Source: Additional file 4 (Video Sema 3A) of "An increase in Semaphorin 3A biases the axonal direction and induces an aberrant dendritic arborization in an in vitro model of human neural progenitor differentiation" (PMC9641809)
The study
The authors raise the level of Semaphorin 3A (Sema 3A), a secreted axon guidance protein, in cultures of differentiating human neural progenitors, either by transfecting the progenitors or by giving them medium from human microglia that overexpress GFP-tagged Sema 3A, and examine the shape and state of the cells.

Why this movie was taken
It is the Sema 3A condition of a set of three; the other two show progenitors given medium from GFP-transfected or non-transfected microglia. Progenitors had been kept for 48 h in a 1:1 mix of Neurobasal/B27 and microglia growth medium. Single panel, label-free phase gradient contrast (no fluorescent marker), 20x objective, 37 °C and 5% CO2. The methods give 24 frames at 5 min intervals and the caption a 60 min exposure; this file has 16 frames and no printed clock, so exact timing is unsure. Scale bar 20 µm.

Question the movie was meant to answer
Do the neurites and cell bodies of the progenitors change during exposure to medium from Sema 3A-overexpressing microglia, and if so how and when?

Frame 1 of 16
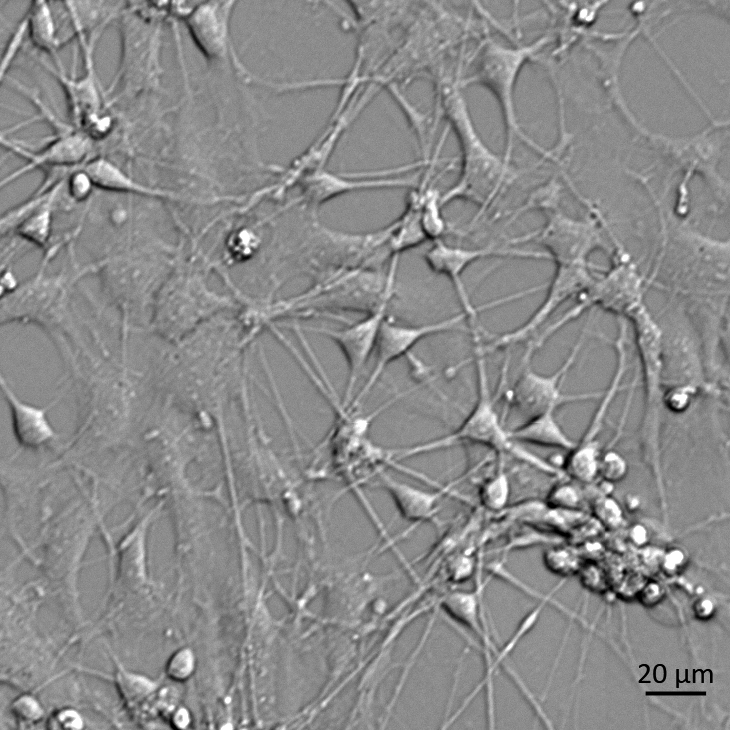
These human neural progenitors have differentiated into an interconnected network. Small, angular, neuron-like cells send out long, thin neurites, many of them bundled, over broad, flat cells that are probably less differentiated progenitors or glia-like cells; without a marker, identity rests on shape alone. Neurites keep their form through microtubules along the shaft and actin at the tip, balanced against actomyosin tension and adhesion to the substrate and to other cells.

The experiment tests that balance. In other neurons, Sema 3A binds neuropilin-1, which signals through plexin-A co-receptors. Plexin signalling weakens integrin adhesion and, through kinases such as Cdk5 and GSK3β, phosphorylates CRMP2, which loosens its hold on tubulin. Growth cones can collapse within minutes, and neurites may then retract. Microglial medium carries other factors too, so the companion control movies matter.

At this point the network is largely intact: the neurites run straight between cells, as if under tension, and cell bodies are drawn into points where processes leave them. Two short processes with swollen tips in the centre could be growing or retracting. The culture is already uneven, with a dense clump of rounded cells and scattered bright, granular bodies that are probably dying cells or debris, so later rounding must be judged against this baseline.

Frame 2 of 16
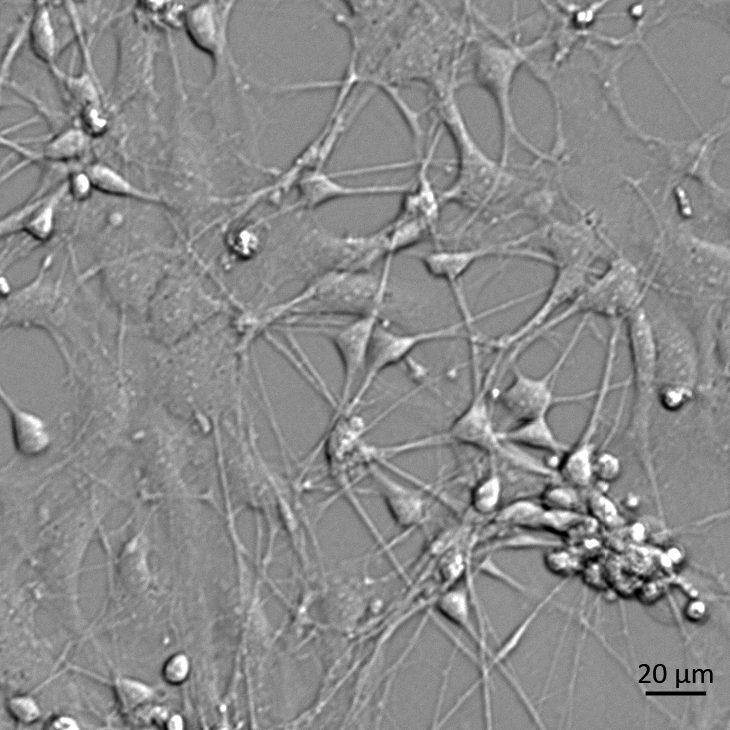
The network holds its overall layout, with no general collapse and no clear loss of a major neurite. The long straight strand below the clump fades over its middle stretch, but the stub near the bundle and the far end both remain in line, so this segment has probably lifted slightly off the focal plane rather than retracted. Beside the flat cells at upper right, the chain of bright beads on their margin smooths out and a kinked thick neurite next to it straightens. Blebs or loosely attached material may have cleared while the neurite tightened; a slight focus change could add to this.

Individual bodies are already moving. In the bright group at upper centre, a compact body draws out a tapering upper end along a neurite, as a cell does when it extends or is pulled in that direction. A spindle-shaped swelling on a neurite below the clump shifts about 7 µm along the shaft and lengthens; it may be a small migrating cell or transported cytoplasm. Beside the clump, one rounded cell becomes more angular, as if regaining traction. The two swollen-tipped processes have neither clearly advanced nor withdrawn. One interval cannot attribute any of this to Sema 3A.

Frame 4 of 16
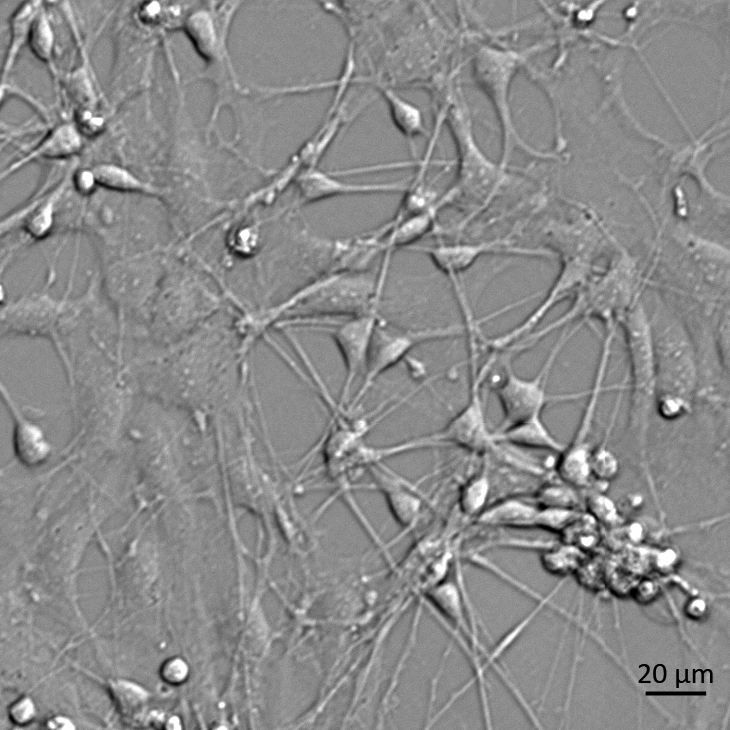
The clearest event is one cell moving about two cell lengths, roughly 25–30 µm, along the network. Near the bright cells at the upper centre, a cell body first stretches into a spindle along a process that reaches down from the flat cell above, then draws up by another 13 µm or so into a compact teardrop close to that flat cell. A thick process leads it and a thin thread trails back toward its start. It may be migrating in a jump, its rear released and its body pulled forward by myosin. Equally, its lower anchorage may have failed and tension recoiled it; so large a move in two frames makes recoil a serious possibility, and weakened integrin adhesion would favour that. The bright granular material it leaves behind stays put, so it was probably not part of the cell.

A few other cells round up slightly: the cell at the edge of the clump loses the angular shape it had gained, and one at upper left shortens its tapered end. Thick neurites and the swollen-tipped processes persist, and the strand below the clump is continuous along its whole length, so there is still no general collapse.

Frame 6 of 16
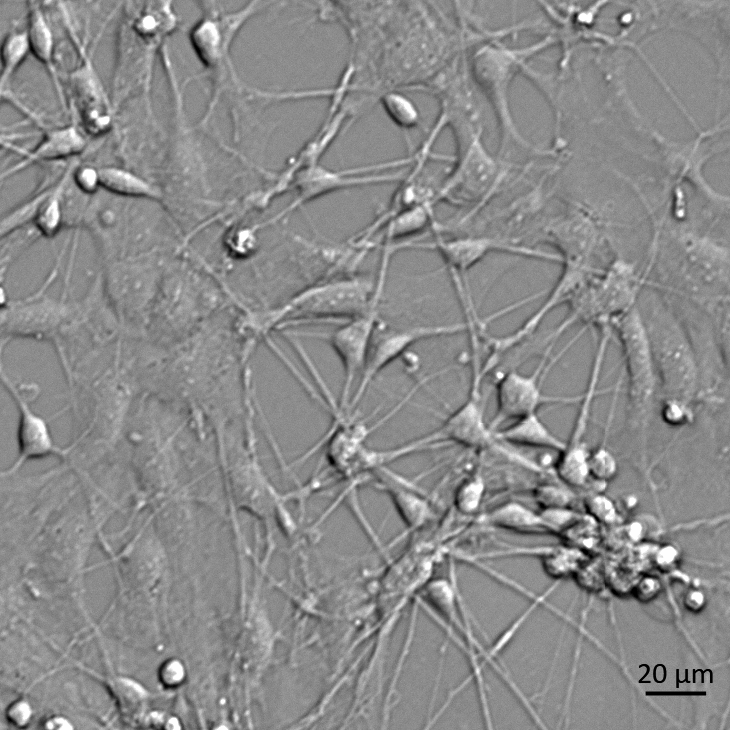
The network is remodelling cell by cell: some bodies lose their drawn-out corners while others gain them. The cell that jumped earlier is now a smooth oval lying against the flat cell: its thick leading process has been taken up as the body arrived, while the thin trailing thread still runs back toward its start. Myosin tension probably rounds the body now that its front has little process left to draw it out. The polygonal neuron above the clump also softens its corners, yet keeps its neurites, so its cortex can relax or contract without the processes collapsing.

One of the central swollen tips has drawn up into a round bead nearer its cell body, the wedge-shaped cell. This fits local retraction, where Sema 3A signalling might act, but bead-like debris would look similar.

The opposite happens at the left edge. A pear-shaped cell hanging from a single process becomes angular, with thin processes now running from its lower end on both sides. It has probably re-anchored there, so adhesion is not failing everywhere. Most thick neurites persist, which still argues against general collapse.

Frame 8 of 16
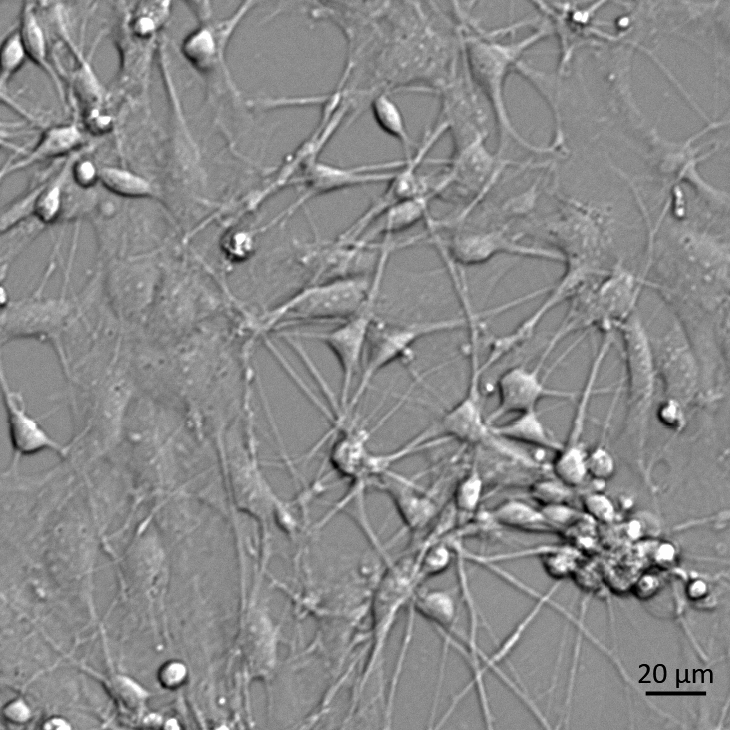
Several cells now give up local attachments while keeping others. A cell in the upper centre, stretched toward a vertical neurite before, rounds that end but keeps its long process on the other side; myosin tension probably reshaped it once one contact let go. Nearby, a thick neurite whose end forks onto the same vertical neurite loses one visible fork and narrows the other from a broad foot to a thin strand, while a small spur is left on its shaft. Its swollen end stays in place, within about 2 µm, so this is thinning and loss of contact rather than a pull-back of the whole end. Loss of adhesion through plexin signalling would fit, but so would ordinary remodelling. The bead of the wedge-shaped cell's swollen-tipped process also reaches the edge of its cell body, completing a short retraction.

Beside the large bundle below the clump, one cell loses its drawn-out shape and a bright round body appears next to it, probably an elongated cell of the bundle rounding up.

The jumping cell now tapers at its rear onto a thicker trailing process, so the pull on it seems to come from behind rather than ahead. The polygonal neuron regains its corners and the left-edge cell spreads a broader base, so adhesion is not failing everywhere.

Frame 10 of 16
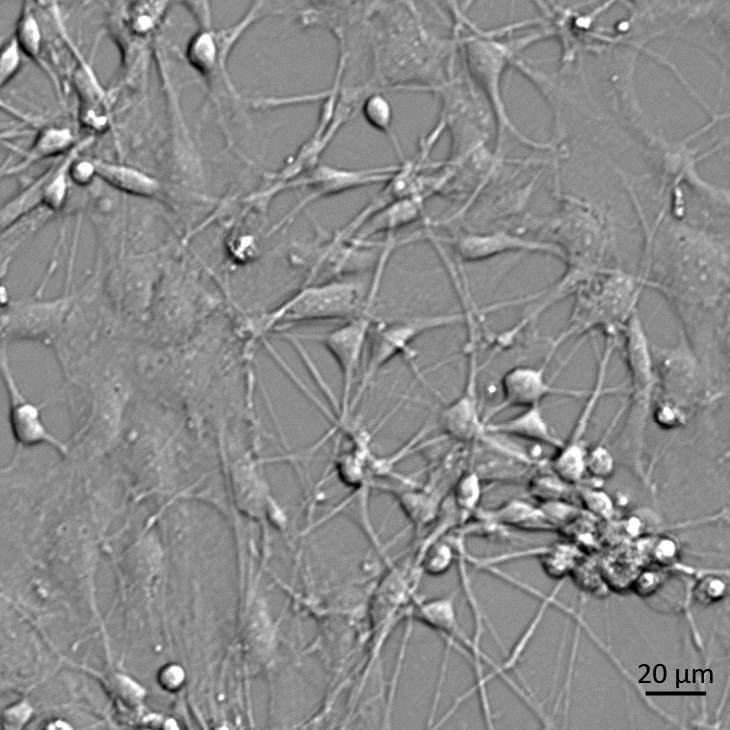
Rounding and re-spreading continue side by side, so attachments still seem to be renegotiated cell by cell. At the left edge, the cell that had spread a broad base draws its body into a compact shape, yet its upper process and both lower processes still hold; it contracts within its contacts rather than losing them. One cell at upper left also smooths into an oval, the polygonal neuron softens its corners again, and the jumping cell rounds up on a thin tether. Cortical myosin tension outweighing adhesion could explain all four.

Yet the rounded cell below the large bundle becomes triangular over both steps, and one at lower left turns angular, so other cells are probably regaining traction. The forked thick neurite keeps losing substance: its shaft thins behind the terminal swelling and the strand that joined it to the vertical neurite fades, which fits cytoplasm redistributing before the end is given up. The neurite below the clump that carries the spindle-shaped swelling bends beside it, suggesting a local change in tension or attachment. Most thick neurites persist: the cell bodies are changing more than the network, and the controls must show whether Sema 3A causes this.

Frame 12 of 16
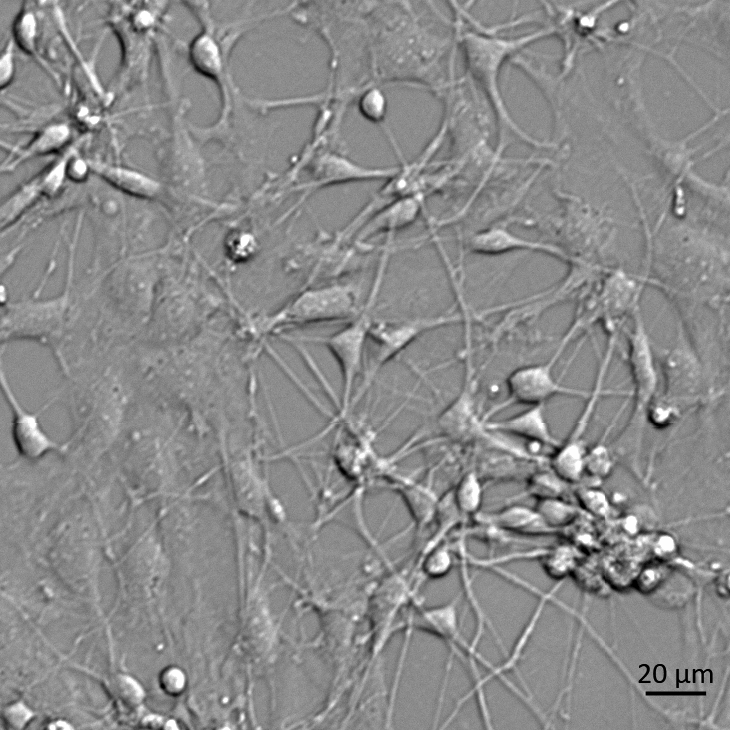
One thick neurite now loses its form altogether. The neurite that had been thinning beside the vertical neurite lets its terminal swelling disperse, and its shaft too breaks into beaded, branching fragments lying over the flat cell. Because shaft and end change together, fragmentation or a retreat that leaves retraction fibres is likelier than re-spreading as a growth cone. The right-hand central wedge-shaped cell, which had already taken in its swollen-tipped process, also lets its lower process fade to a faint trace. These are the plainest neurite losses so far, and the kind Sema 3A would predict, yet neighbouring thick neurites are untouched.

Several bodies shorten toward the processes they have kept. The upper-centre cell that had rounded its free end draws in its rear by about 4–5 µm, leaving a teardrop on its long process. Myosin contraction behind a secure attachment would do this, whether in migration or recoil. The polygonal neuron narrows toward its right-hand process, and the flat, granular cell beside these neurites gathers into a smaller, raised body.

The oval cell at upper left elongates again onto a thicker lower process, so its rounding was reversible. More changes in the second step, as in earlier pairs; that step probably covers about twice the time, so it is no sign of a shared, sudden response.

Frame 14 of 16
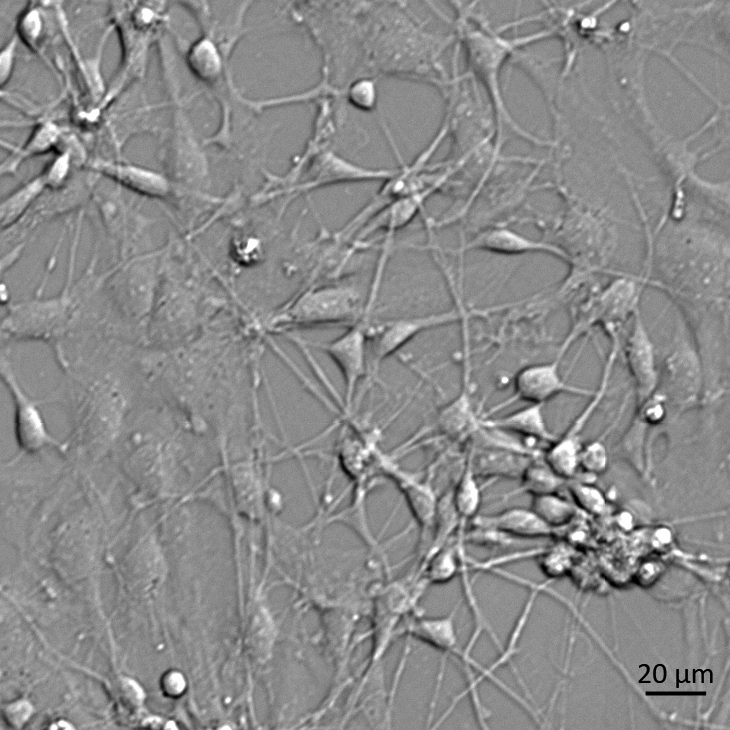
The network keeps redistributing tension through the attachments its cells retain. The right-hand central wedge-shaped cell loses the last of its thick lower process; only fine, curved strands resembling retraction fibres remain where it ran, while the sister cell beside it keeps its own thick process to the same hub. Retraction is therefore selective between immediate neighbours in the same medium, which argues for local differences in adhesion or receptor level rather than a uniform collapse.

The teardrop cell in the upper centre draws another 3 µm or so toward its long process, trailing a thin rear thread; translocation and continuing recoil both remain possible. The jumping cell shifts about 4 µm and becomes angular, and the cell beside the large bundle is drawn into a point, probably regaining traction.

Other cells lose spread: the oval upper-left cell rounds again, and the left-edge cell slims into a smooth oval. In the upper-left cluster a bright round cell disappears while a flat crescent appears a few micrometres away, so it has probably re-spread or shifted. The polygonal neuron's right-hand process now ends visibly at the thick neurite it crosses, and that neurite bows away from the neuron there, so the neuron is probably not what pulls it. Change again concentrates in the second, probably longer, step.

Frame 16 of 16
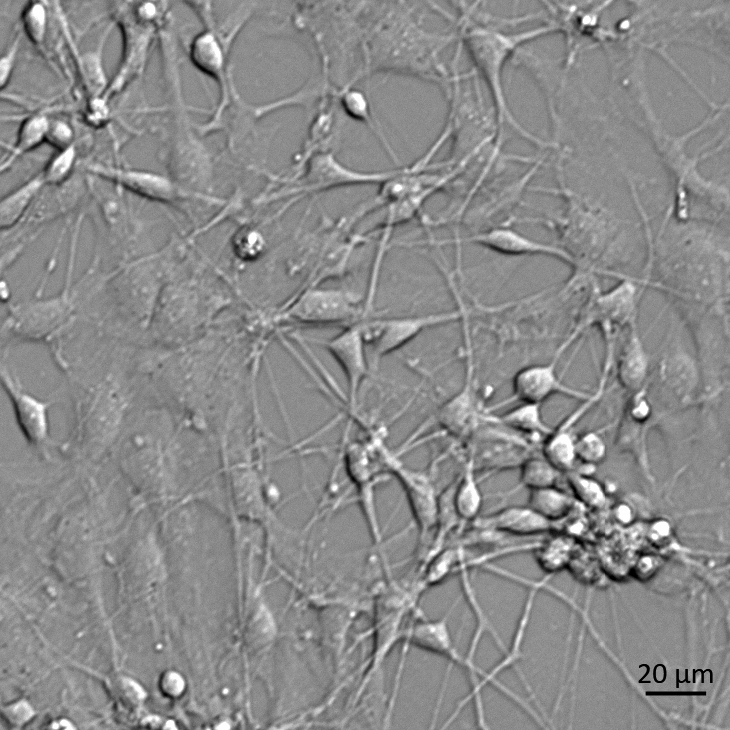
In the last interval, the cells keep trading attachments while the network holds. The left-edge cell draws out its lower side process to a barely visible thread and gathers into a tapered body on its upper process, so contraction probably continued as that contact thinned; the small anchor point it was attached to stays behind. In the upper-left cluster, the flat crescent rounds up into a cell beside its neighbour. The polygonal neuron becomes smaller and rounder, and the thick neurite next to it bends more sharply as the neighbouring cells shift, so tension along that neurite is still changing.

Others elongate: the upper-left oval regains a thick lower process, the jumping cell stretches along its tether, and the cell beside the large bundle becomes a spindle aligned with it. The upper-centre teardrop slips back by 2–3 µm and then regains most of it, with no net advance, as a body held elastically between two attachments would.

The wedge-shaped cell's lost process does not regrow. Overall, cell bodies repeatedly round and re-extend while most major neurites survive and a few are lost. Local adhesion loss through Sema 3A could contribute, but this movie shows no general collapse and cannot assign cause without the controls.

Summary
These human neural progenitors form a network in which microtubules stiffen neurites, actomyosin pulls on them, and adhesions hold the ends; in other neurons, Sema 3A shifts that balance by weakening adhesion and loosening microtubule support. None of these molecules is visible here. Change alternates between small and roughly double steps, as expected if every third of the 24 recorded frames is missing. At the stated 5 min intervals the 16 frames would span about 115 min, or about 60 min if the caption's exposure is the whole recording; times below give both.

By frame 4 (about 25 or 13 min), one tethered cell had jumped some 25–30 µm along the network. By frame 8 (55 or 29 min), a swollen-tipped process had drawn back to the central wedge-shaped cell, a thick forked neurite had begun to thin, and a cell beside the vertical neurite had released one contact. By frame 12 (85 or 44 min), that thick neurite had broken into beaded fragments. By frame 14 (100 or 52 min), the wedge-shaped cell had lost its lower process. By frame 16 (115 or 60 min), the left-edge cell and polygonal neuron were smoother and less spread, while the upper-left oval had re-elongated. Most major neurites persisted.

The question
Partly. Bodies round or become teardrops from frame 4 onward, often reversibly (upper-left oval, frames 8–16). A few neurites are lost: the forked thick neurite (thinning by frame 8, fragmented by 12), and two processes of the wedge-shaped cell (frames 4–9 and 10–14). The effect is selective, not a collapse. In sensory neurons, Sema 3A retracts growth cones quickly and axons gradually over about 3 h [PMC2217550], so a short movie may catch only the start.

The controls limit the conclusion. With GFP medium, bodies also round and travel about 15 µm along neurites; in non-transfected medium, a spindle cell slides more than 20 µm. Over equal frame gaps the whole-field pattern changes more here than in the GFP field but about as much as in the non-transfected one. Rounding and translocation are therefore not specific to Sema 3A. Neurite loss could be, but it needs blinded counts in many fields, and an early response could precede frame 1.

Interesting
1. Two cell bodies travel along the network. The upper-centre cell advances about 16 µm toward its kept process between frames 4 and 16, with a slip back near the end; the jumping cell moves about 17 µm more after its jump. This could be neuronal migration or step-by-step release of tension. Similar travel in both controls makes ordinary migration more likely than a Sema 3A response. Test: track nuclei and centrosomes, with and without blebbistatin or neuropilin-1 blockade.

2. Two wedge-shaped neighbours joined to one hub fare differently: one loses its lower process while the other keeps its own. They may differ in receptor level, adhesion or the kind of process. The difference is clear, its cause unknown. Test: stain the same cells afterward for neuropilin-1, plexin-A and axon or dendrite markers, and compare purified Sema 3A with Sema 3A-depleted medium.

3. Neurites bend where others meet them: the swelling-bearing neurite below the clump from frame 10, and the one crossed by the polygonal neuron's process from frame 14, which bows away from that neuron. Neurites may be zippering together or exchanging tension. Test: cut one branch by laser and measure recoil, or block adhesion molecules such as NCAM.

4. A flat, granular cell contracts into a compact body between frames 4 and 16, but a flat cell in the GFP control does so too, so this is probably not a Sema 3A effect. Test: stain for GFAP and nestin, and count such cells in all three media.

